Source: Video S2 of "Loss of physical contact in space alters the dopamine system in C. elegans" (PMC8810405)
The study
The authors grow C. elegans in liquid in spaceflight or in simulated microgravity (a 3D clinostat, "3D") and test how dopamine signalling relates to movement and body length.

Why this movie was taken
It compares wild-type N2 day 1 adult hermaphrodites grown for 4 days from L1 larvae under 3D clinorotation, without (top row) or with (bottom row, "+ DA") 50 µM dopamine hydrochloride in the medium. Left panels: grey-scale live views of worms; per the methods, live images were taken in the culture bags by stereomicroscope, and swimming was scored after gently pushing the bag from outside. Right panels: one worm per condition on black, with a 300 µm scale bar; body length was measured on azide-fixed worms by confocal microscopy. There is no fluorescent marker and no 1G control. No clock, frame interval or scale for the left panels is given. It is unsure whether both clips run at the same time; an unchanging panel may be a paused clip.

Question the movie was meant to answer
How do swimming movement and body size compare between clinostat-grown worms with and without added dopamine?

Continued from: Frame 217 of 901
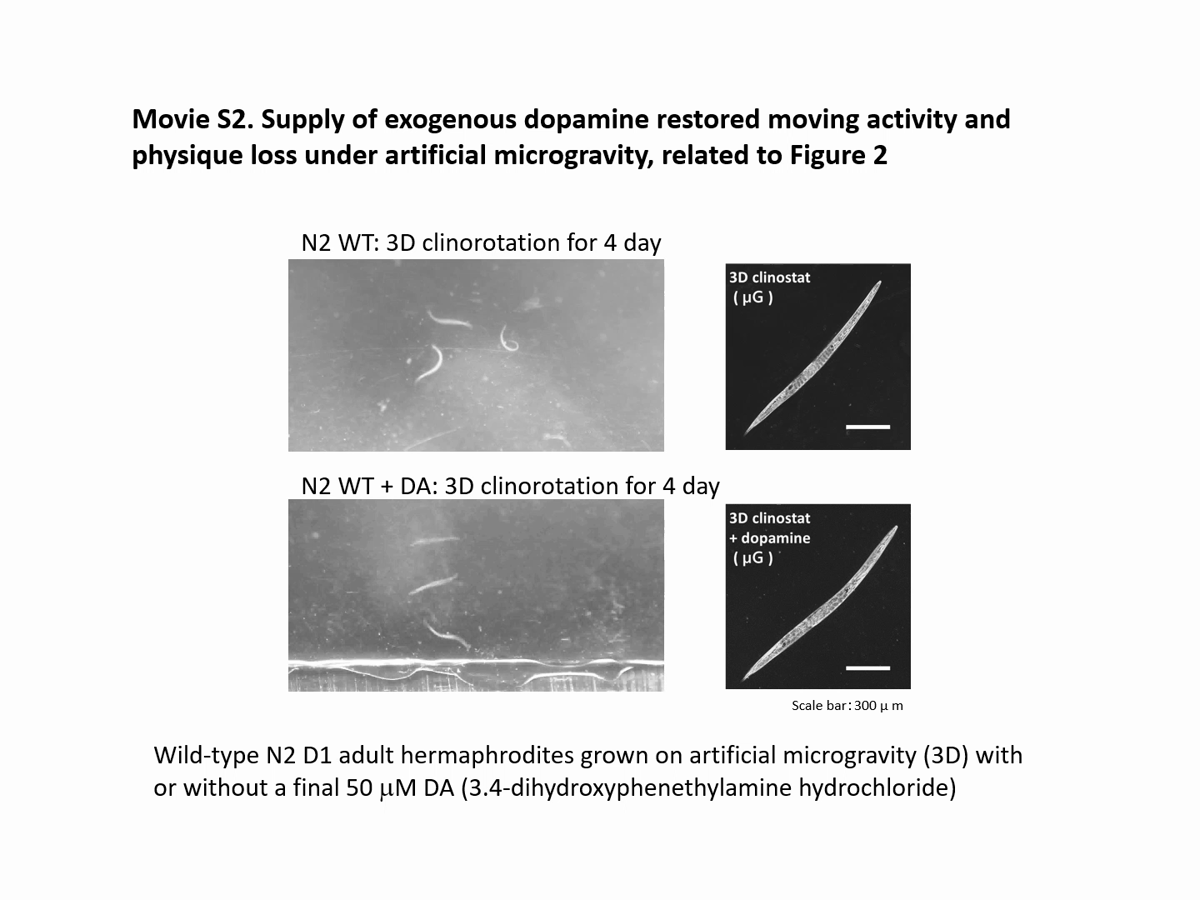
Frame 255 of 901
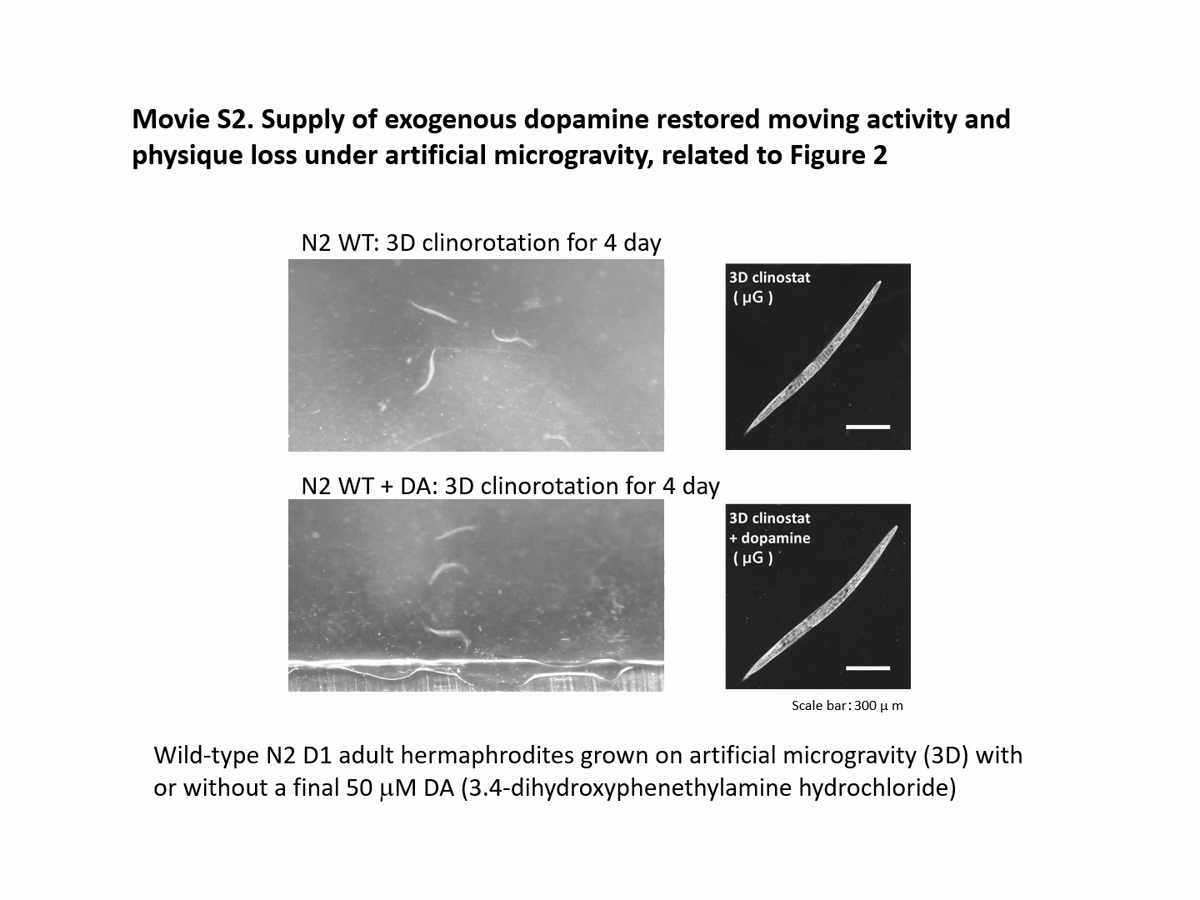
The right-hand untreated worm completes a deep coil and comes out of it still swimming. Its hook closes into a 6-shaped loop, persists for about 20 frames while its neighbours each complete a stroke or more, then opens through a C into a shallow U with the body lying along a new axis. Wild-type swimmers are known to stop and curl into an O or a 6 [PMC4102393]. Recovery weakens the idea of a lasting snag and fits a strong, sustained contraction on one side, perhaps a reorienting turn, though a brief obstruction or bending out of view could look similar. The lower-left worm again bends deeply to both sides.

With dopamine, the middle worm goes from arch to U and arches again, then has a straight phase. The lowest passes from hooked arch to nearly straight, stays so for about as long as one of its neighbour's strokes, and then forms a deep U and an arched S. The upper one now makes a deep arch, so its earlier shallow bends did not reflect a fixed limit. In *dat-1* mutants, excess extracellular dopamine paralyses swimmers through DOP-3 [PMC4065251]; these treated worms show no such paralysis, but no clear rate advantage either.

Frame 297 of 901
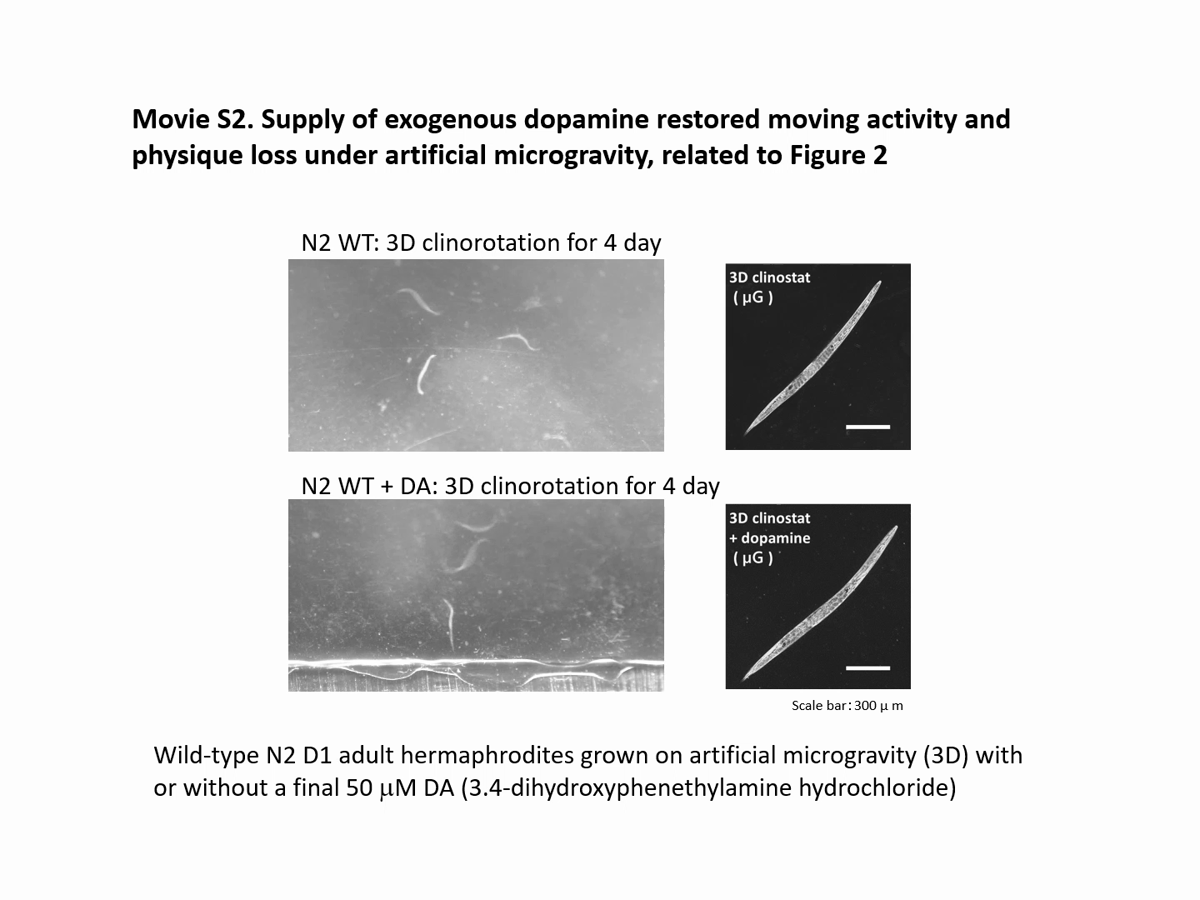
The lowest dopamine-fed worm changes heading toward the edge of the bag without coiling, and then its swimming pauses. Its body passes from a shallow S lying along the edge to an oblique curve and a hooked C, then lies almost straight and roughly perpendicular to the edge. A bias toward bending on one side over a stroke or two could steer it this way, though drag from the nearby edge or rolling of the body could also contribute. It then barely changes shape for the last dozen frames, about as long as one full stroke of the middle dopamine-fed worm, so its rhythm has probably fallen quiet, although bending out of view cannot be excluded.

The middle dopamine-fed worm keeps alternating between arch and U about every 14 frames and forms a marked S, while the upper one goes to a U, so the travelling wave continues in both.

Without dopamine, the lower-left worm goes from a C to an opposite J, straightens and returns to a C, confirming its two-sided rhythm. The right-hand worm reverses from U to arch, and its coil has left no lasting deficit. It strokes more slowly than the middle dopamine-fed worm, but faster than the lowest one.

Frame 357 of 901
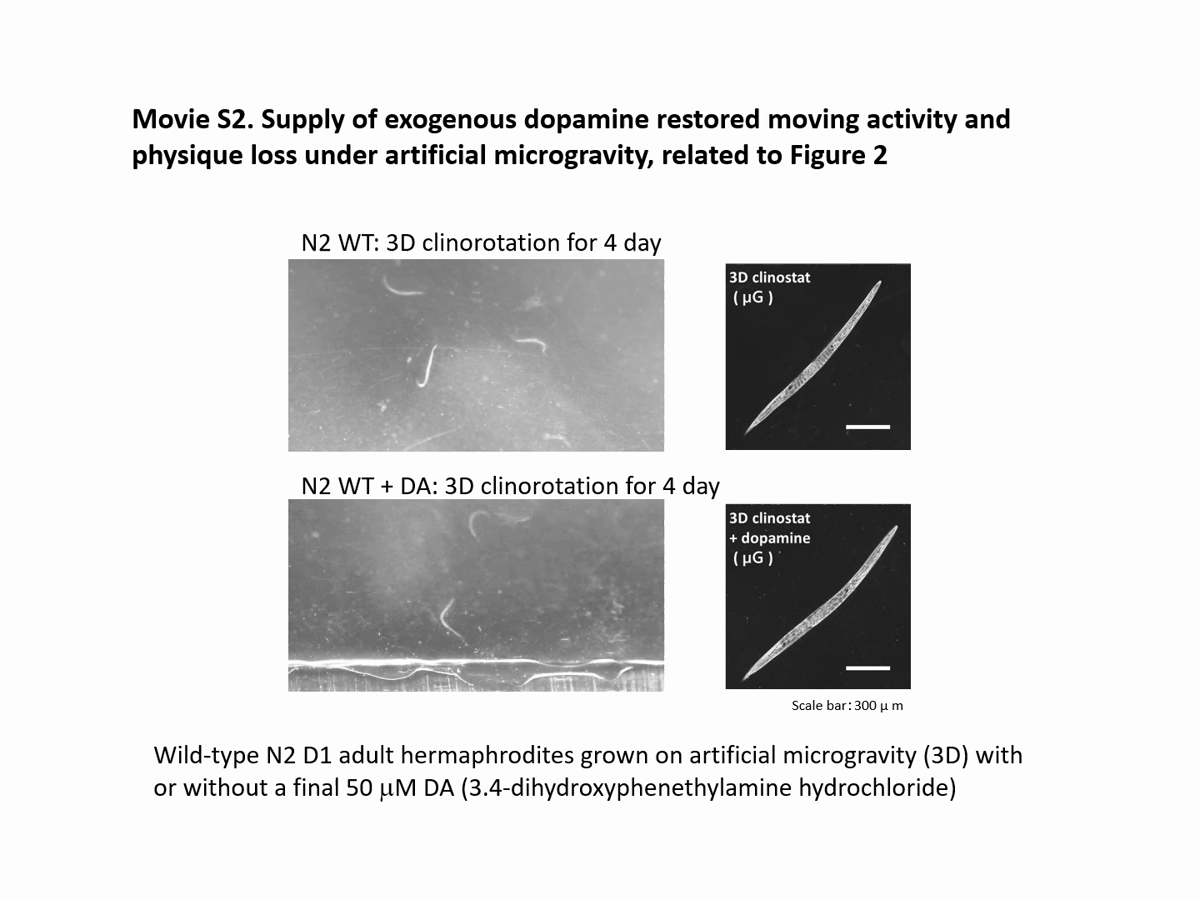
The lowest dopamine-fed worm bends again, but slowly. After lying almost still at first, it curves to one side, then deeply to the other, and finally reverses into a sharp bend; each return to the same side takes nearly 40 frames, about three times as long as its earliest strokes. Both dorsal and ventral muscles are still driven, so the change is in pace, not in one-sided strength. Its middle companion keeps alternating about every 14 frames, moves toward the upper worm, and meets it end to end; the long S seen there is two animals, not one longer wave. It then draws apart and curls into a deep C. The upper worm also keeps bending, though it is faint.

Without dopamine, the right-hand and upper worms alternate regularly about every 18 to 22 frames. The lower-left worm slows markedly: its C opens gradually, and then an opposite hook forms at one end while its earlier curve persists at the other. This again supports a bending wave passed along the body, at a low rate.

Thus each condition now holds one slow animal. Both slow worms are the sharpest in view, so contact with the bag film might be loading them, but a change in arousal would do the same.

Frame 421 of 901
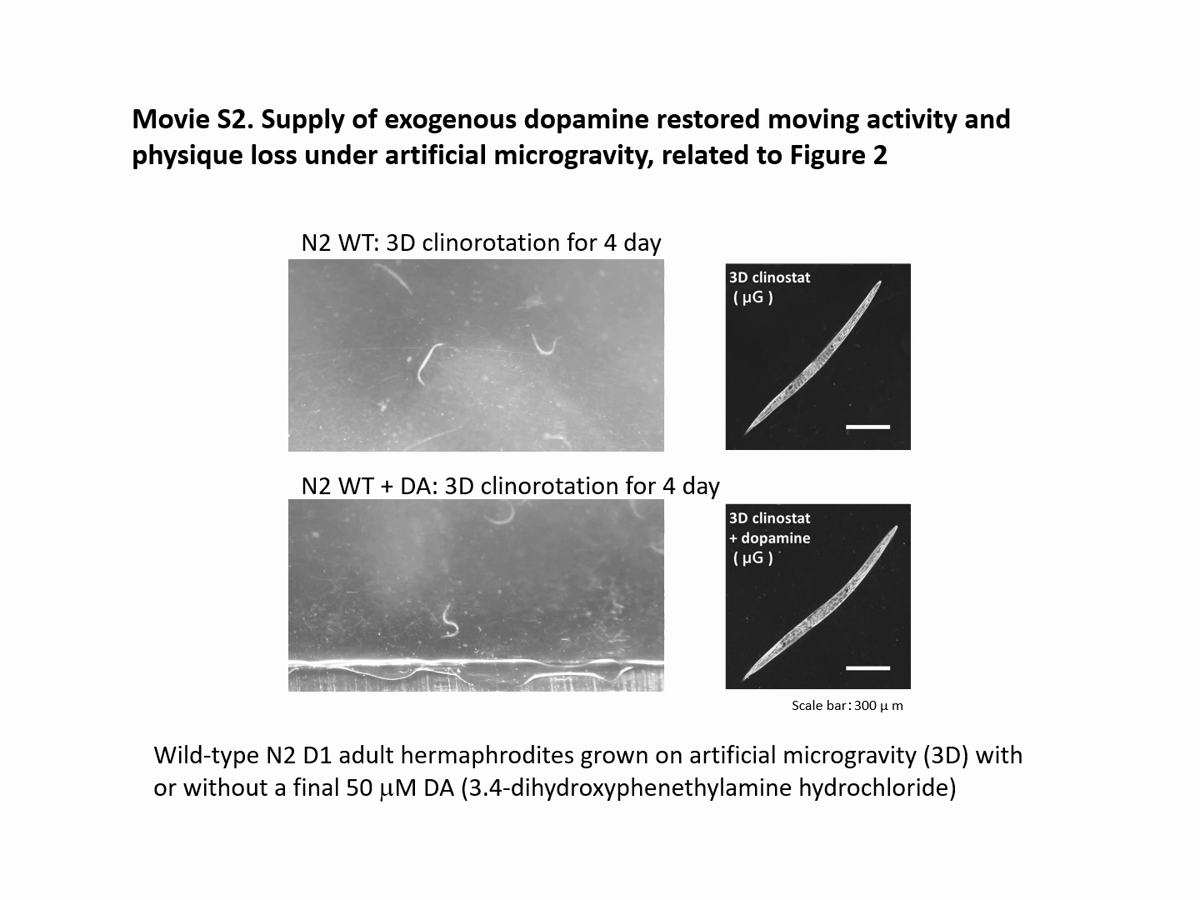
The lowest dopamine-fed worm has changed its bending pattern: strokes are now slow, and it packs more bends into its body than a usual C-shaped swimming stroke. From a single angular bend it forms an S with a deep terminal hook, passes through a C with a bend at each end, and returns to a hooked S, taking about 40 frames between similar bends and moving little. Neighbouring body regions are therefore contracting on opposite sides at once. In other work, increasing mechanical load lowers both wavelength and bending frequency [PMC4277086], and crawling, with tight S-shaped bends at about 0.5 Hz against about 1.6 Hz for swimming, depends on dopamine receptors [PMC3969370]. Slower and tighter bends together fit such a shift, through contact with the bag or possibly added dopamine, but it is one animal and foreshortening could tighten the bends.

The dopamine-fed worms at the upper edge meet end to end again and keep reversing much faster, so slowness is not a general effect of the treatment.

Without dopamine, the right-hand worm looks shortened for a while, probably bending out of view, and then goes from U through arch to a deep U. The lower-left worm holds its J for a long time and only slowly shifts its hook to the other end, so it is at least as slow as the slow treated worm.

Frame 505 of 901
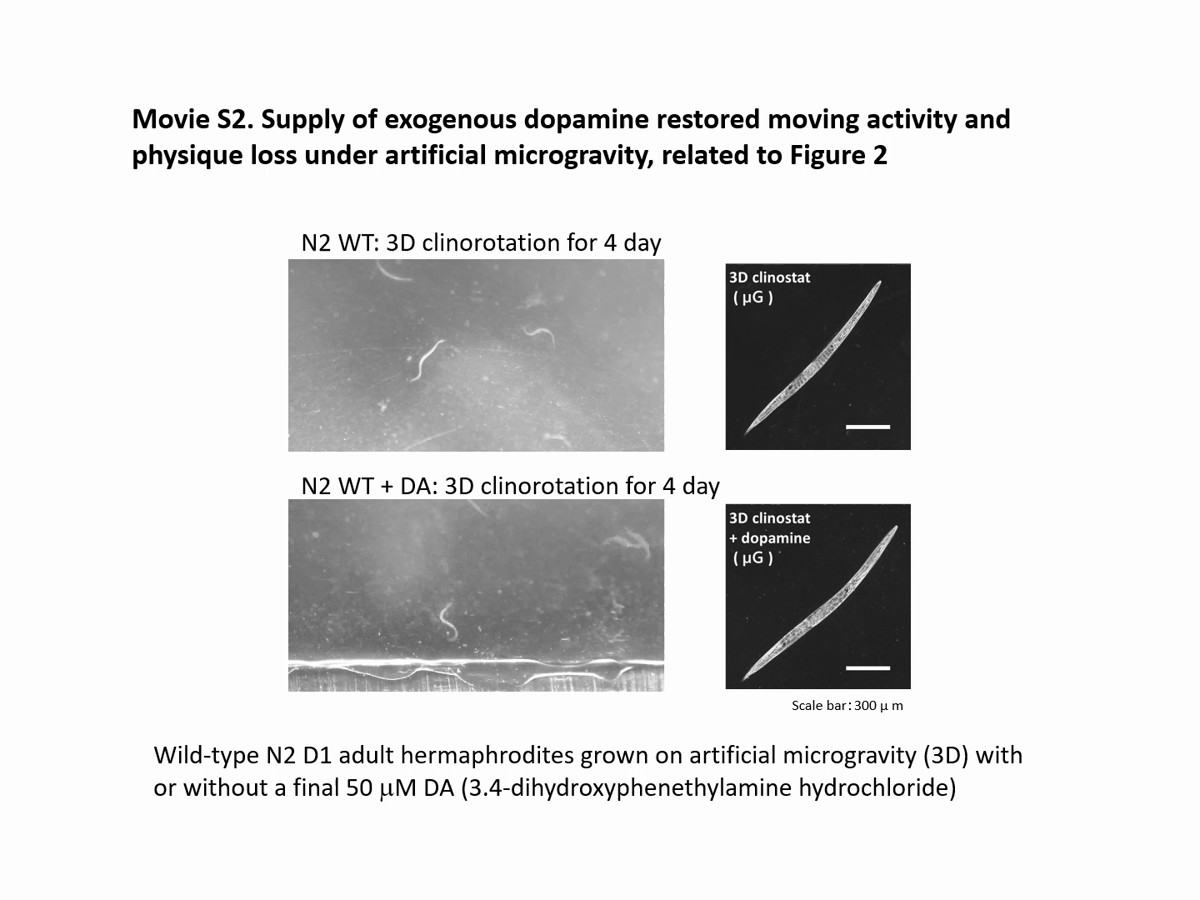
The slow, shortened bending pattern persists in the lowest dopamine-fed worm: it makes a whole-body C twice, alternating with hooked S-shapes, about 45 frames apart. Alternation between C and S means it is not a stable crawl-like gait; the tight S-shapes probably mark phases of a slow travelling bend. The worm hardly advances despite this muscle activity, so contact with the bag or an irregular wave may be spoiling its thrust.

The untreated worms are now just as slow. The right-hand worm goes from U through S to arch and repeats this with a similar 40 to 50 frames between arches, less than half the rate it showed before, and the lower-left worm reverses its C and regains it more slowly still. The upper worm bends little and is slipping out of view.

At the upper edge, a dopamine-fed worm closes into a loop, holds it for about 15 frames, then straightens and makes a U; this could be a turn or a curl, as in the untreated coiler. Two more dopamine-fed worms enter from the far side of the view and cross, reversing their bends every 12 to 15 frames before they overlap. Thus only treated worms keep a fast rhythm here, a hint in favour of dopamine, though one treated worm is slow and the faster animals swim elsewhere in the bag.

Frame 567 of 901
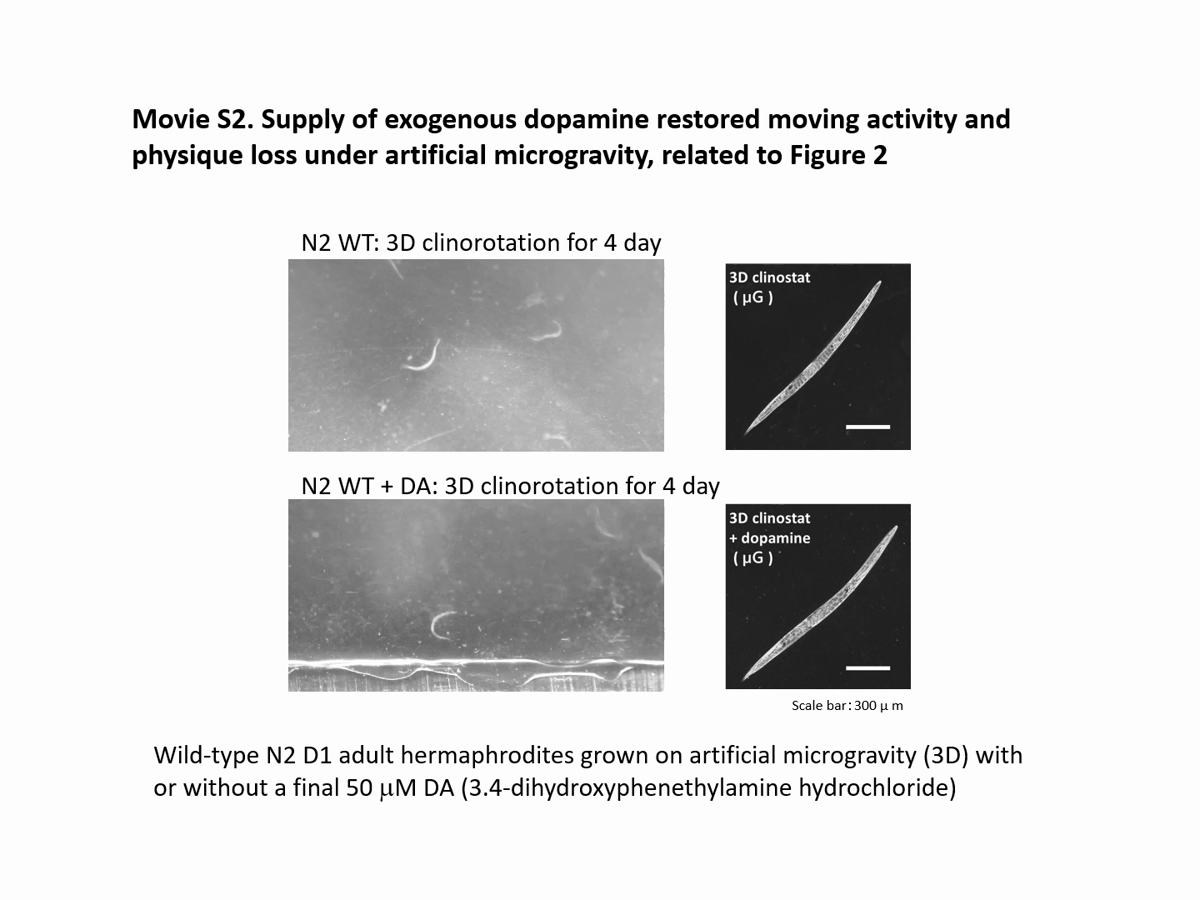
The right-hand untreated worm coils a second time and recovers, again fitting a turn-like, strong one-sided contraction better than a fixed snag. Its arch tightens almost into a loop, then opens through an S into the opposite bend, so the contralateral muscles take over normally once the contraction relaxes. Repeated coiling could also reflect imperfect inhibition of the contracting side, or bending partly out of view.

The other untreated worms are also less active. The upper one leaves the view, and the lower-left one makes a J to the same side three times with nearly straight phases between, without a full opposite stroke.

The lowest dopamine-fed worm goes from C through S to a reversed hook and back to C in about 32 frames, slightly quicker than before, and still advances little. Its two companions separate after crossing and then bend independently, each reversing and returning in roughly 12 to 15 frames, so contact did not leave them entangled. At this stage the treated worms as a group stroke more vigorously, but a coil interrupts ordinary strokes, the sample is small and the clips may not share timing.

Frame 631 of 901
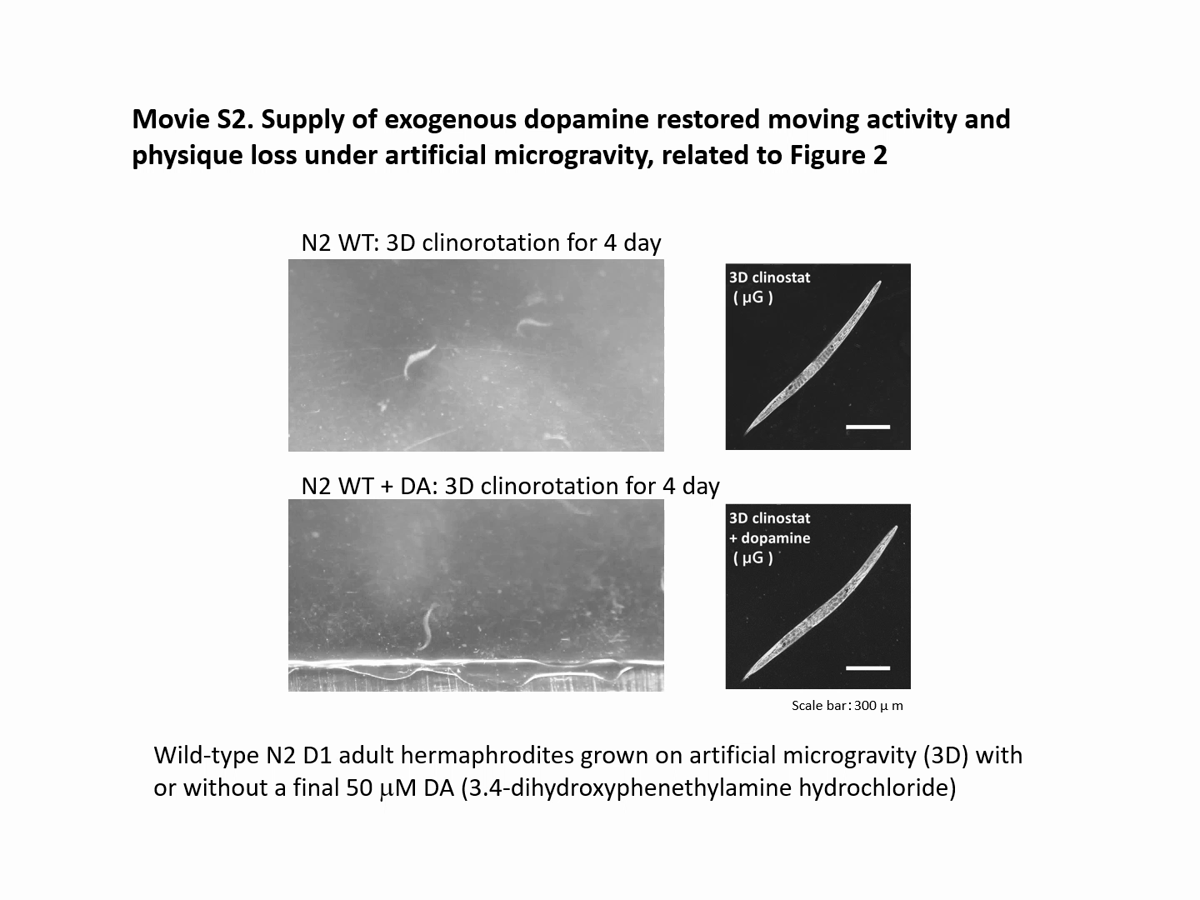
Swimming speeds up in both conditions. The lowest dopamine-fed worm shortens its cycle to about 19 frames, and its bends become whole-body strokes again: it goes from hook to arch and back about three times, ending in an S. It still moves only a fraction of a body length, so faster alternation alone does not yet give it much thrust; the nearby bag edge may hinder it. Its two companions bend independently, and one moves almost out of view beyond the side edge.

Without dopamine, the right-hand worm recovers fully from its second coil. It swings between arch and U about every 15 frames, at least as often as the treated worm, so neither the coil nor the slow spell reflects lasting muscle weakness. The lower-left worm goes from a J through a shallow S to a deep U, lies nearly straight for about a dozen frames, then forms a deep opposite arch and an S, so its two-sided rhythm is back as well.

Such slowing and recovery in single animals suggests shifts in arousal or in contact with the bag. In this interval there is no rate advantage for dopamine.

